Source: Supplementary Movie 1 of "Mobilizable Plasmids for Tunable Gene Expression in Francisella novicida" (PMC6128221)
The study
The authors build two plasmids (pFNMB1, pFNMB2) with a promoter induced by anhydrotetracycline (ATc) and different ribosome binding sites. They test them in F. novicida beside an older plasmid, pKK289Km, which has a constitutive promoter.

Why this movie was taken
Each strain lacks one type VI secretion system (T6SS) gene (iglF, iglI or iglC; "d" in the labels means deletion) and carries that gene on a plasmid. Live bacteria on agarose pads, after 1 h at 37°C, show IglA-sfGFP (grey), a fluorescent label for the T6SS sheath. Single-panel close-ups play one after another; the label gives an example number, strain, plasmid and, where relevant, colony or ATc dose (250 ng/ml for iglF and iglI in pFNMB1, 500 for iglC). Each clip covers 5 min at 2 frames per minute; the printed clock runs 0 to 300 s, so it should restart with each clip. Displayed contrast for the iglC pFNMB2 strain was set to match the others. Scale bar length is not stated in the text available.

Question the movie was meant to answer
How does the IglA-sfGFP signal behave over time in each mutant-plasmid combination, and does it differ between plasmids or colonies?

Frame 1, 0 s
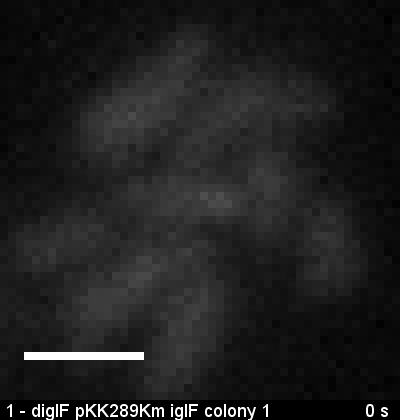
Francisella novicida builds its type VI secretion system as a contractile injection machine. A membrane-anchored baseplate seeds an inner tube of the Hcp-like protein IglC, and an IglA-IglB sheath polymerises around it. Other work shows that sheaths usually assemble at a cell pole, that contraction drives the tube outward, and that the unfoldase ClpB then recycles the subunits. IglA-sfGFP therefore reports two states: unassembled subunits glow throughout the cytoplasm, while a sheath concentrates them into a bright focus or rod that should shrink abruptly on firing and then fade. These cells lack iglF and depend on constitutive pKK289Km for it, so the test is whether plasmid-made IglF restores this cycle, and whether every colony behaves alike.

At the start, most IglA-sfGFP appears unassembled. A cluster of perhaps eight short, crowded bacteria fluoresces weakly and fairly evenly, so the sheath protein is being made even where no structure is evident. One cell near the centre of the cluster holds a small focus, modestly brighter than its cytoplasm and apparently toward one end. It may be a sheath forming, already contracted, or seen end-on, but overlapping cells or noise in this dim signal could also produce it. A single frame shows neither assembly nor contraction; growth, shortening or loss of that focus would be the evidence.

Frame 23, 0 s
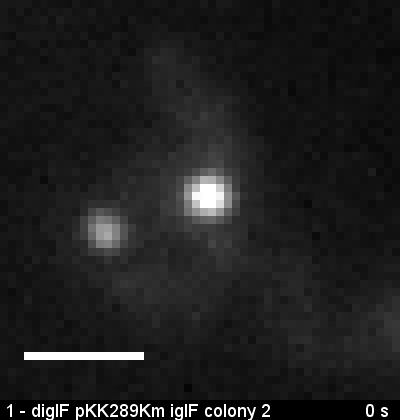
In colony 1, plasmid-made IglF restores a full sheath cycle. In the first cluster, one cell nucleated IglA-sfGFP at a pole by 60 s and extended a rod along its whole length by 150 s. By 180 s the rod was about 60% as long and much brighter, so it fired between those views; it then broke into two foci and had dispersed by 300 s. The end at the starting pole was the one that moved inward, suggesting that the sheath had let go of its anchor. The faint central focus noted earlier was a nascent sheath: a short rod at 60 s, compact toward the cell's other end at 90 s, gone by 180 s. Other cells fired out of phase, and one site that contracted by 120 s was assembling again from 240 s. In the second group, a short rod condensed by 60 s and faded by 240 s as its cytoplasm brightened, as expected if ClpB returns subunits to the pool, while a neighbour built a polar sheath from 120 s.

The current view starts a different clip, colony 2. Two cells hold intense, round foci while cytoplasmic signal is very dim, so IglA is heavily concentrated there. These could be contracted sheaths, end-on sheaths or inert aggregates; persistence without rods would favour aggregates.

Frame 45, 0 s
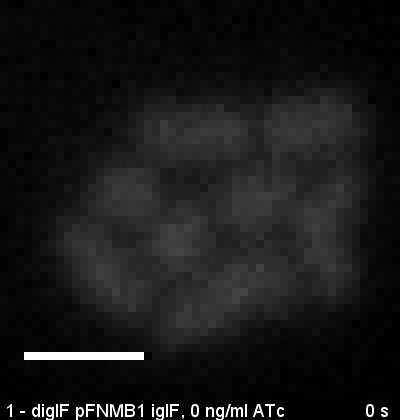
Colony 2 does not show the sheath cycle seen in colony 1, although both carry iglF on pKK289Km. Its cells keep IglA-sfGFP locked in compact foci: two in the first group and five in the second stay round and bright from 0 to 300 s, never extending into rods or dispersing, while the cytoplasm stays dim. One focus wanders slightly but moves as a whole. This favours inert aggregates, perhaps from an imbalance among sheath components, though contracted sheaths that ClpB fails to recycle could look similar. In other work, cells lacking ClpB filled with bright foci, and some non-dynamic foci formed even without a working T6SS (PMC5481754). A faint spot beside the brightest focus comes and goes, clearest at 60, 120 and 300 s and shifting position each time; it could be a small mobile assembly, but it is too dim to identify.

The view now shifts to uninduced pFNMB1 iglF. About eight cells hold dim, diffuse IglA-sfGFP with no clear focus, so IglA is present but apparently unassembled. That is expected if the promoter is tight and little IglF is made, but later frames must show that sheaths stay absent.

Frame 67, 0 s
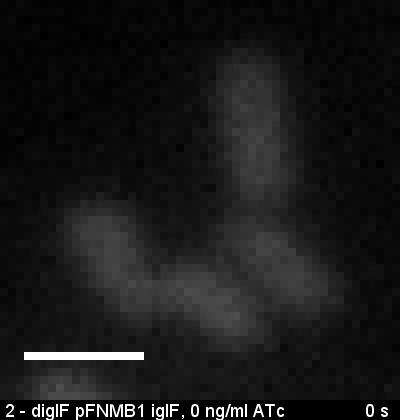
IglF supply now looks like the switch for sheath assembly in these cells. Without ATc, the cluster kept IglA-sfGFP dim and diffuse through 300 s, supporting a tight pFNMB1 promoter: too little IglF is made to permit visible assembly, although IglA is present.

With 250 ng/ml ATc, several neighbours ran asynchronous sheath cycles, and firing itself was bracketed. One cell built a rod from 60 s that was longest and thin at 120 s; by 150 s it was about 60% as long and brighter, so it contracted between those views, and it had gone by 240 s. The short rod present at 0 s was a compact focus by 60 s and dispersed by 90 s, leaving its cell's cytoplasm relatively bright; a new rod appeared there by 240 to 270 s and was compact at 300 s, so this cell, or one overlapping it, assembled again. Below it, another sheath started by 120 s, extended by 150 to 180 s, contracted by 210 s and was fading afterwards. Three further foci rose and dispersed. This turnover contrasts with the inert foci of pKK289Km colony 2.

A second uninduced group now starts with four cells in view and one at the edge, again diffuse and without foci.

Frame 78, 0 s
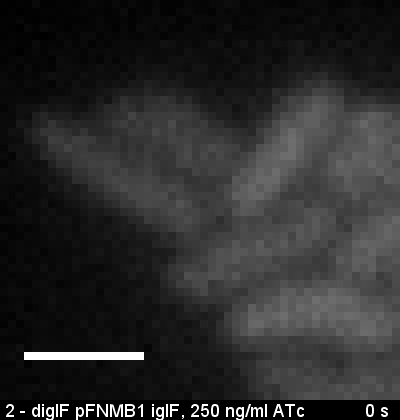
Without induced IglF, the second uninduced group also fails to build sheaths. All four fully visible cells keep IglA-sfGFP spread through the cytoplasm from 0 to 270 s, and slight pixel-level unevenness never settles into a lasting focus or rod. Together with the first group, this strengthens the case that sheath protein alone is not enough. IglF probably acts at or before the start of polymerisation, although a block here cannot tell us which step it serves. Only about a dozen cells have been followed, so rare assembly remains possible.

The new clip, with 250 ng/ml ATc, starts with crowded cells whose IglA is also mostly unassembled. Two cells are brighter, but their glow fills much of the cell body, which suggests larger subunit pools or overlap with neighbours rather than a distinct sheath. A diffuse start does not contradict induction: assembly is intermittent, and these pools could supply sheaths later in the clip.

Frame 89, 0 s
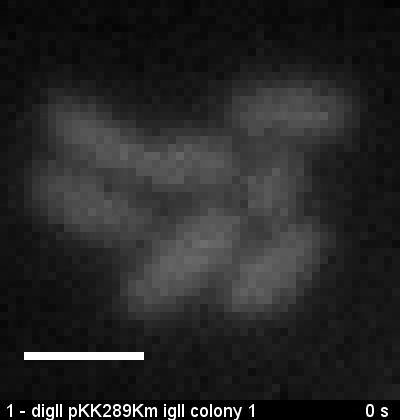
With IglF induced, one cell ran a whole assembly and recycling sequence within this 5 min clip. The brighter cell, diffuse at 0 s, held an IglA-sfGFP focus near one end by 30 s and a short, elongated sheath from 60 to 120 s. Its cytoplasm lost about half its signal by 90 s while a neighbour lost only about 15%, so subunits were drawn in beyond the general fading of this clip. The sheath was rounder and weaker by 150 s, a faint patch at 210 s and gone by 240 s as the cytoplasm brightened again. It never became a long rod, so contraction is inferred, probably between 120 and 150 s, followed by slower recycling, presumably by ClpB. This confirms that the bright diffuse pool was usable subunits.

Neighbours were out of phase: one held a polar focus from 30 s that peaked near 90 s and then dwindled without extending, while another gained a focus at 180 s as its cytoplasm darkened and had nearly lost it by 300 s.

The next test is iglI supplied by pKK289Km, colony 1. About seven cells start with diffuse IglA and no clear sheath, so complementation cannot yet be judged.

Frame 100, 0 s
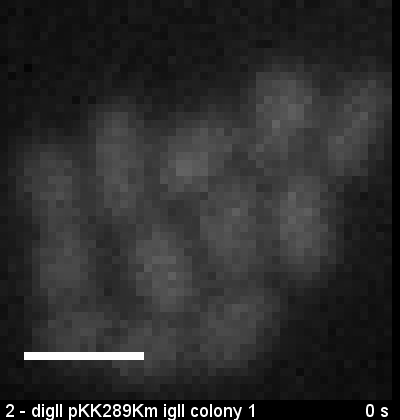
Constitutive pKK289Km does not visibly restore sheath assembly in the first iglI colony 1 group. All seven cells keep IglA-sfGFP spread through the cytoplasm from 0 to 270 s. Brief unevenness along the brightest cells never becomes a stable rod or focus, and no cell's cytoplasm darkens as subunit recruitment would require. IglA is therefore present but unassembled, matching the block seen without induced IglF rather than the persistent foci of iglF colony 2. Other work found IglI necessary for Francisella sheath assembly, so these cells probably lack functional IglI at a suitable level, perhaps through plasmid mutation or poor expression. Without a measure of IglI, the cause stays open, and assembly could also have been missed by chance.

A second group from colony 1, about twelve crowded cells, also starts diffuse. One central cell is slightly brighter toward one end; only persistence or growth would make that patch a sheath.

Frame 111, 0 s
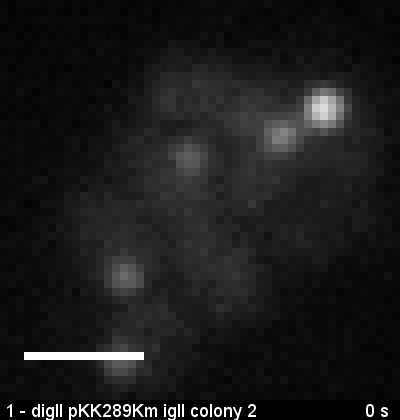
IglI supplied by pKK289Km again fails to support visible sheath assembly in colony 1. In the second group, all of the roughly eleven cells keep IglA-sfGFP spread through the cytoplasm from 0 to 270 s. The brighter patch in the central cell spreads along the cell body rather than growing into a rod, and no cytoplasm darkens, so it was probably uneven subunit signal. With about eighteen cells silent across two groups, chance is a weaker explanation than a shared defect in this colony, such as too little functional IglI.

Colony 2 starts in a very different state: five compact, round foci of unequal brightness stand out against dim cytoplasm, so IglA is concentrated in a few places. They resemble the inert foci of iglF colony 2, but one time point cannot separate aggregates from contracted or end-on sheaths. Shrinkage with cytoplasmic recovery would indicate working sheaths. Either way, the same plasmid and gene give different IglA states between colonies.

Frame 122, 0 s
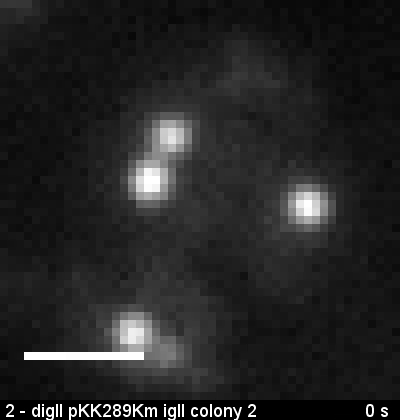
IglA in iglI colony 2 is more mobile than the first view suggested, so these foci are not all inert. One medium focus, beside the brightest one, held to 60 s and weakened by 90 to 120 s. By 180 s it had become a cell-length glow, a weaker focus formed there at 210 s, and that had spread out again by 240 s. The lower-left focus was gone by 60 s, when a broad patch stood farther along its cell, and the signal was diffuse by 120 s, as if subunits returned to the pool. Another focus stood near that cell's end from 150 s, just after the lowest focus was last seen at 120 s, so it may be new assembly or that focus moving. Weak foci also appeared late in two other cells, by 270 to 300 s.

The brightest and central foci persisted throughout, as aggregates might. Without clear rods or a caught contraction, working sheaths are possible but unproven; soluble clusters or foci drifting out of focus could look similar.

A second colony 2 group starts with four intense compact foci, plus a dimmer patch beside one, and dim cytoplasm. Whether these persist will show which behaviour dominates.

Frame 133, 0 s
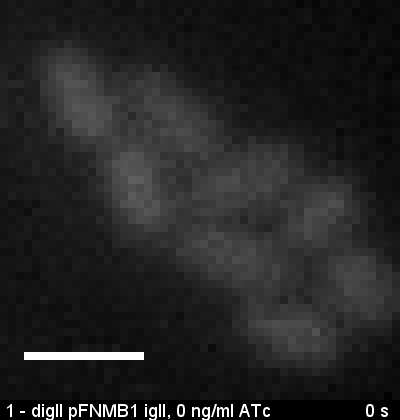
Persistent foci dominate in the second iglI colony 2 group, so most visible IglA there is held out of the assembly cycle. All four intense foci stay compact from 0 to 270 s, with no extension into rods and no recovery of the dim cytoplasm. Two neighbouring foci draw closer by 60 s and the lowest one drifts, but they move as whole bodies, as aggregates or unrecycled contracted sheaths could.

A smaller pool may still assemble. Faint, spread-out signal in the topmost cell gathers into a weak focus by 60 s and stays to 270 s, while the dim patch beside the lowest focus is elongated at 210 and 270 s, possibly a short sheath. Neither contracts or disassembles, so a working cycle remains unproven.

The system now switches to iglI in uninduced pFNMB1. About eight cells start with dim, diffuse IglA and no foci, as expected if little IglI is made without ATc and assembly requires it; later frames must test that.

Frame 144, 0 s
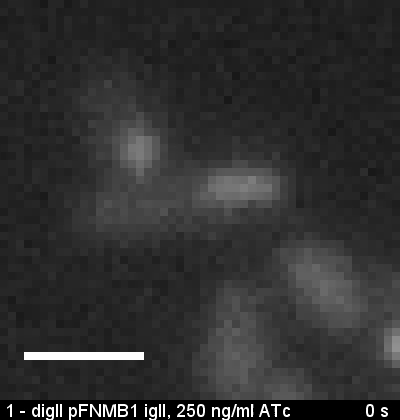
Without ATc, the iglI mutant does not visibly assemble sheaths. All eight cells keep IglA-sfGFP spread through the cytoplasm from 0 to 270 s, and no patch of signal lasts or grows as its cytoplasm darkens. This repeats the uninduced iglF result, so pFNMB1 probably leaks too little of either protein to permit assembly. The sheath subunit is present, but a partner it needs is apparently missing.

With 250 ng/ml ATc, IglA is already organised in some cells at the start. One holds a straight rod, narrower than the diffuse cells nearby, with little cytoplasmic signal around it, which best fits an extended sheath that has drawn in most of its subunits. Another has a compact focus beside dim cytoplasm, and a bright focus sits at the edge of view; these could be short, end-on or contracted sheaths, or aggregates. Other cells remain diffuse, so the population is mixed, as asynchronous cycling would produce. Induced IglI thus appears to permit polymerisation, but contraction and recycling remain to be shown.

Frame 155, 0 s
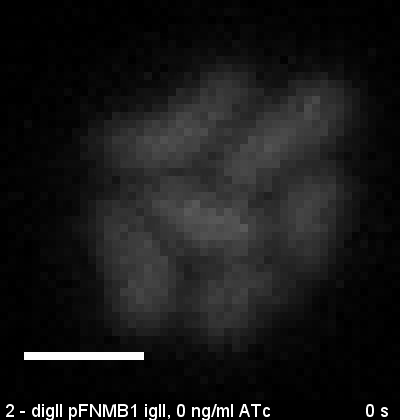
Induced IglI supports a full sheath cycle, the clearest so far in the iglI mutant. The rod present at the start was still growing, about a third longer at 30 s, and its far end advanced away from the cell end where it had begun. By 60 s it was only about 60% of that length, thicker and a third brighter, so contraction fell between 30 and 60 s, toward the starting end. It was a compact focus at that end by 120 s, weakened by 210 s and was gone by 240 s, as signal refilled the cell body. Shortening thus fit within 30 s and dispersal took about three minutes, consistent with fast firing followed by slower recycling, presumably by ClpB. The neighbour's focus was also a working sheath: it lengthened by 30 s as its cytoplasm dimmed, was short and brighter by 60 s, compact by 90 s and had largely dispersed by 150 s. A third focus came and went at the edge of view between 90 and 150 s. Two cells stayed diffuse throughout, so induction permits assembly without synchronising it.

The second uninduced group starts with six cells holding diffuse IglA and no distinct sheath, as expected if IglI is limiting.

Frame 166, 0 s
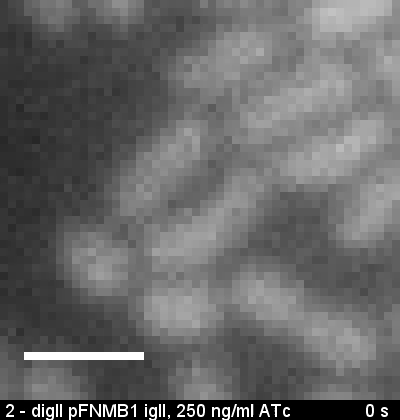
Uninduced iglI cells again fail to build sheaths. All six keep IglA-sfGFP spread along the cell body from 0 to 300 s, and the few brighter pixels seen at the start in two cells do not persist or grow. Their brightness stays level throughout, so the subunit pool is neither drawn into a sheath nor visibly lost to bleaching. With about fourteen uninduced cells silent across two groups, low IglI remains the best explanation, since induced cells of the same strain did cycle.

The second group given 250 ng/ml ATc starts with IglA mostly unassembled too. Roughly eight cells in view, and others at the edge, glow diffusely; one is modestly brighter toward one end, too weakly to call a sheath. The raised background suggests a different display range or light from ATc itself, so this brightness does not show more IglA. These may be cells between assembly events, which later frames must test.

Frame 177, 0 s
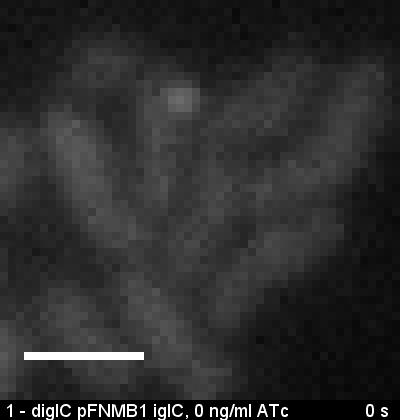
Given induced IglI, one cell took its sheath through the full sequence, from nucleation to recycling. Its IglA-sfGFP stayed diffuse to 90 s, gathered into a focus at one pole by 120 s, brightened there as the cytoplasm dimmed by 150 s, and formed a rod spanning much of the cell by 210 s. By 240 s the sheath was about 70% as long, brighter and tilted, so it contracted between those views; it was a round focus at 270 s and gone by 300 s as the cell body refilled. Growth thus took about 90 s, while shortening fell within one 30 s gap. Polar origin fits a membrane-anchored baseplate that seeds the sheath. On contraction, though, the end at the starting pole moved inward and the sheath swung across the cell, so it may have come off that anchor. Neighbours stayed diffuse, so firing is asynchronous and only a minority assembled.

The mutant now lacks iglC, the inner-tube subunit, and has no ATc. Most cells hold dim, diffuse IglA, as expected if the sheath needs a tube as scaffold. One modest focus at a cell end could be leaky IglC allowing assembly, an aggregate or a stalled complex; later frames should show whether it cycles.

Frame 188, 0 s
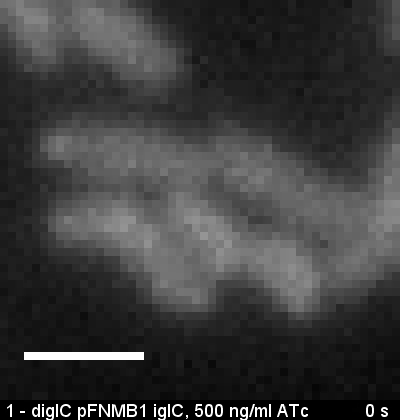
Without ATc, the iglC mutant shows no sheath cycle. Most cells keep IglA-sfGFP spread along the cell body from 0 to 300 s, consistent with the sheath needing IglC tube as its scaffold. The one focus noted earlier stays at the same cell end throughout, wavering and ending slightly brighter, but never extending, contracting or dispersing. That argues against a firing sheath and favours an aggregate or an assembly stalled for lack of tube protein, though leaky IglC cannot be excluded. A neighbouring cell shows a weak spot at one pole that flickers: present at 30 s, lost at 60 to 90 s, back from 210 to 270 s and nearly gone at 300 s. It could be an unstable polar assembly or a small focus drifting through the focal plane, but it never builds up.

With 500 ng/ml ATc, another group starts with diffuse IglA and no distinct focus or rod. The cells look brighter, but without a known common display range this need not mean more IglA. As in induced iglF and iglI cells, these pools may precede assembly; later frames must show whether induced IglC lets them polymerise.

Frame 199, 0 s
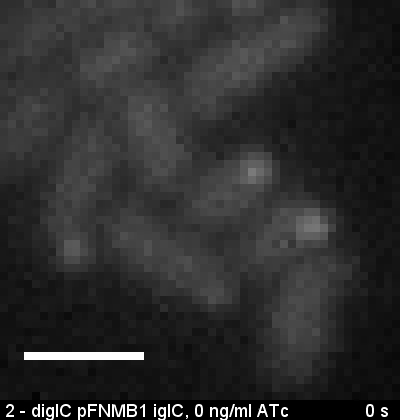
Induced IglC lets one cell gather much of its IglA into a polar structure and then release part of it, as a sheath cycle might. This cell was diffuse at 0 s. A focus stood at one pole by 30 s, and by 60 s the far end of the cell had lost about 40% of its signal while neighbours lost only 5 to 15%, so subunits were recruited beyond the general fading of this clip. The focus was brightest at 120 s, still strong at 150 s and much weaker by 210 s, as the cytoplasm partly recovered; a residual focus at about half the peak brightness then held steady to 300 s. No extended rod was seen, so contraction is inferred: the sheath may have stood end-on or fired between views. Loss of signal over about 90 s resembles the recycling in induced iglI cells, although the residue was not cleared. Neighbours stayed diffuse.

The second uninduced group starts with modest polar foci in three of roughly eight cells, so the earlier uninduced focus was not a one-off. Leaky IglC, assemblies stalled at baseplates for lack of tube, or aggregates pushed to the poles could explain them; only cycling would support leak.

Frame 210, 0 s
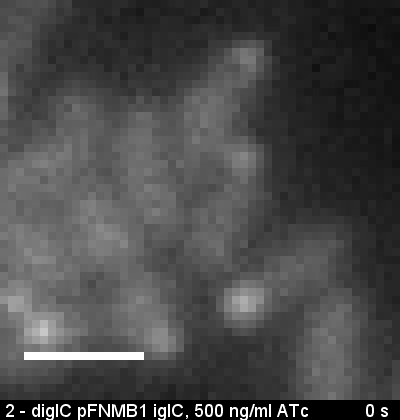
Without induced IglC, some cells hold IglA at a pole but never complete a visible sheath cycle. Two of the three starting foci stay at their poles from 0 to 300 s, ending about a quarter brighter without forming a rod or dispersing, while the cytoplasm stays level. The third fades by 120 s and weakly returns by 270 s, while a neighbour's polar patch appears by 30 s, weakens and is back at 270 s; such faint fluctuation could be focus drift. The uninduced iglF and iglI cells lacked polar foci, so losing the tube may leave a different dead end. Perhaps baseplates still form and gather sheath protein without a tube to build on, though aggregates or slow growth from leaky IglC remain possible.

With 500 ng/ml ATc, the next cells start with two bright foci, one at a clear cell pole, and several weaker ones amid diffuse IglA. Because uninduced cells have foci too, only extension, contraction or dispersal would show that induced IglC is working.

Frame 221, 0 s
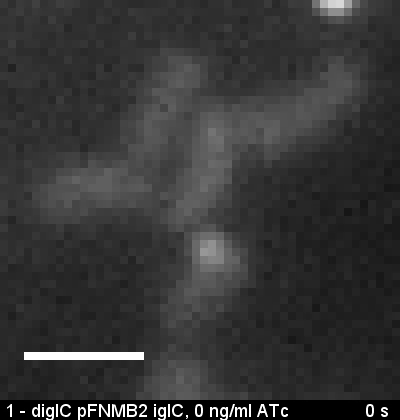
Induced IglC supports a complete sheath cycle, supplying the extension step missed in the first induced iglC cell. The cell with the bright polar focus already had a partly assembled sheath. By 60 s IglA-sfGFP had lengthened from that pole toward mid-cell while the cytoplasm dimmed by about a quarter, several times more than in neighbours, as tube and sheath growth would require. By 90 s the sheath was a compact, brighter focus back at the pole, so contraction fell within that 30 s gap. It was still intense at 150 s, weaker by 210 s and a faint spot from 240 s as the cell body brightened again, consistent with slower ClpB recycling. Another bright focus, in the crowded cells, vanished by 60 s. Two neighbours kept weak polar foci throughout, like uninduced cells, so induction does not put every focus into a cycle.

pFNMB2 without ATc now starts: most cells are diffuse, one has a modest polar focus and a brighter focus sits at the edge of view. With its different ribosome binding site, leak could differ, but stalled complexes or aggregates remain possible.

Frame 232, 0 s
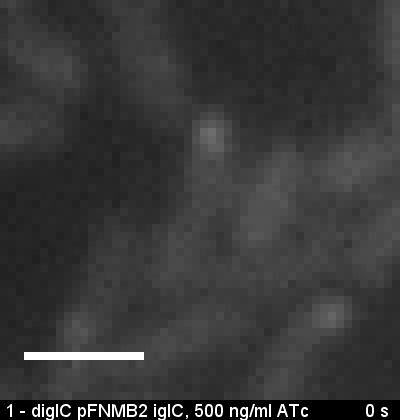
Without ATc, the iglC mutant carrying pFNMB2 shows no sheath cycle, only the polar dead end already seen in uninduced pFNMB1 cells. One cell's IglA-sfGFP focus stays compact at the same pole from 0 to 270 s, slightly sharper by the end, while its cytoplasm neither empties into a rod nor refills. The intense focus at the edge of view also persists, though its cell cannot be followed. The other cells remain diffuse, apart from a weak polar patch in one at 270 s that may be only flicker. Polar foci without IglC induction thus occur with both plasmids, so they probably reflect losing the tube protein, as stalled assemblies or aggregates, rather than one plasmid's leak, although slight leak from both remains possible.

With 500 ng/ml ATc, the next cells start mostly diffuse, with modest polar foci in two and a fainter one in a third. They resemble the uninduced foci, so only extension, shortening or dispersal would show that pFNMB2 supplies enough IglC.

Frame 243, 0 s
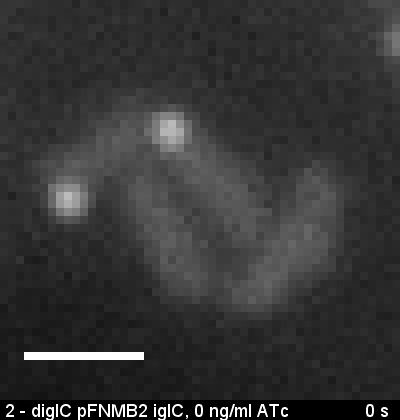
Induced IglC from pFNMB2 supports a full sheath cycle, so this plasmid can also supply enough tube protein. One of the modest polar foci was a growing sheath: by 30 s IglA-sfGFP extended from that pole as a short rod, and it reached about three times its starting length by 120 s, while the cytoplasm dimmed. By 150 s the sheath was about 40% shorter, much brighter and tilted, so contraction fell within that 30 s gap. Both ends now lay inward of their former positions, the polar end most of all, suggesting the contracted sheath had let go of its polar anchor. It condensed to a round focus by 210 s, lay nearer mid-cell at 240 s and was faint by 270 s as the cell body partly refilled, consistent with ClpB recycling. The other two polar foci persisted unchanged, so similar-looking foci have different fates.

The second uninduced group starts with two bright, compact foci at cell ends, one where two cells meet, and another at the edge of view. The cytoplasm still glows, so IglA is not depleted; stalled assemblies, aggregates or leaky sheaths remain possible.

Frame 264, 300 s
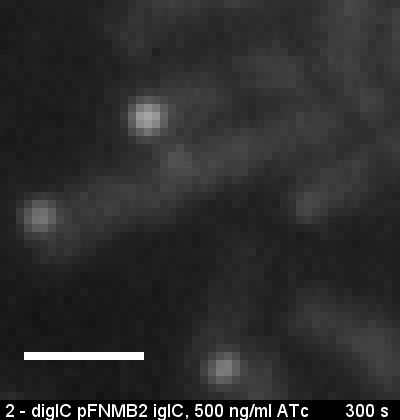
Induced IglC from pFNMB2 supports sheath cycling in three structures here, strengthening the single full cycle seen before. At the left cell end, an extended sheath held its length to 90 s, then was about 30% shorter and brighter by 120 s, so it fired in that gap; it rounded up and had weakened by 300 s. It lay across the neighbouring long cell's axis, so it may span a pole or belong to a separate cell. The sheath at upper right was still growing to 60 s, contracted by 90 s to about two-thirds of its length, and had nearly gone by 240 s as its cell body brightened, fitting ClpB recycling. The lowest sheath began as a polar focus at 30 s while its cytoplasm dimmed, extended by 150 s, was shorter and brighter by 180 s and was dimming at 300 s. Firing is thus asynchronous between neighbours. One compact focus persisted, so induction still does not mobilise every focus.

Without ATc, the second group's three foci stayed compact from 0 to 300 s. Their persistence favours stalled assemblies or aggregates over cycling through IglC leak.

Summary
Francisella* fires its T6SS by polymerising an IglA-IglB sheath around an IglC tube, contracting it, then recycling subunits, in other work through ClpB (PMC5481754). With ATc, each missing gene on pFNMB1, and iglC on pFNMB2, allowed this cycle, as did pKK289Km iglF colony 1. There, one cell nucleated IglA at a pole by 60 s, extended a cell-length rod by 150 s, contracted it by 180 s and dispersed it by 300 s. An induced iglI rod grew to 30 s, contracted by 60 s and was gone by 240 s; an iglC pFNMB2 sheath grew to 120 s and shortened by 150 s. Extension took about 1 to 2 min, each well-resolved contraction fit one 30 s gap and left about 55-70% of the length, and dispersal took about 2 to 3 min, with neighbours out of phase; published rates are similar (PMC5481754). Without ATc no cycle was seen here: IglA stayed diffuse in iglF and iglI cells, while some iglC cells kept stable polar foci. With pKK289Km, iglI colony 1 stayed diffuse, and both colonies 2 mostly held persistent foci.

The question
Largely answered for behaviour over time. IglA-sfGFP cycled between diffuse pool, sheath and compact focus in ATc-induced strains, but not in uninduced ones (compare iglI pFNMB1 at 250 ng/ml with its 0 ng/ml clips). With pKK289Km, behaviour depended on colony: iglF colony 1 cycled and colony 2 kept static foci, whereas iglI colony 1 stayed diffuse and colony 2 mixed persistent foci with a few changing ones. The study's wide-field movie agrees: about 90% or more of colony 2 foci were still in place after 300 s, against under a third in iglF colony 1, and iglI colony 1 had none. For iglC, induced pFNMB1 and pFNMB2 cells cycled alike, but in the wide fields uninduced pFNMB2 cells held at least three times more foci per cell area than uninduced pFNMB1 cells. Adjusted contrast makes that ratio uncertain and prevents comparing brightness. ATc clips, unlike the others, faded overall in cells and background, so cytoplasmic dimming must be judged against neighbours. Protein levels were not shown, and no clip tests iglC on pKK289Km.

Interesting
First, uninduced iglC cells held lasting polar foci (second pFNMB1 group, 0-300 s), unlike uninduced iglF or iglI cells, and in the wide fields these foci were commoner with pFNMB2 and sparser after ATc. Baseplates may gather sheath protein without a tube, though aggregates or leaky IglC are possible. I am fairly sure of the difference and unsure of its cause. Plasmid-free iglC mutants, baseplate co-labelling and photobleaching recovery would test it.

Second, persistent foci in the pKK289Km colonies 2 coincided with dim cytoplasm, so they may trap IglA and starve new assembly. I am sure they persist, less sure they are inert; cells lacking ClpB show similar bright foci in other work (PMC5481754). Sequencing the plasmids, blotting IglF and IglI, and labelling ClpB would separate aggregation from failed recycling.

Third, contracted sheaths do not always stay at the starting pole. In two iglF colony 1 cells (60-90 and 150-180 s), an induced iglI cell (210-240 s) and an induced iglC pFNMB2 cell (120-150 s), the starting end moved inward on contraction, whereas other sheaths shortened toward that end. Contracted sheaths may often detach. This rests on a handful of cells at 30 s spacing; faster imaging with a labelled baseplate would test it.

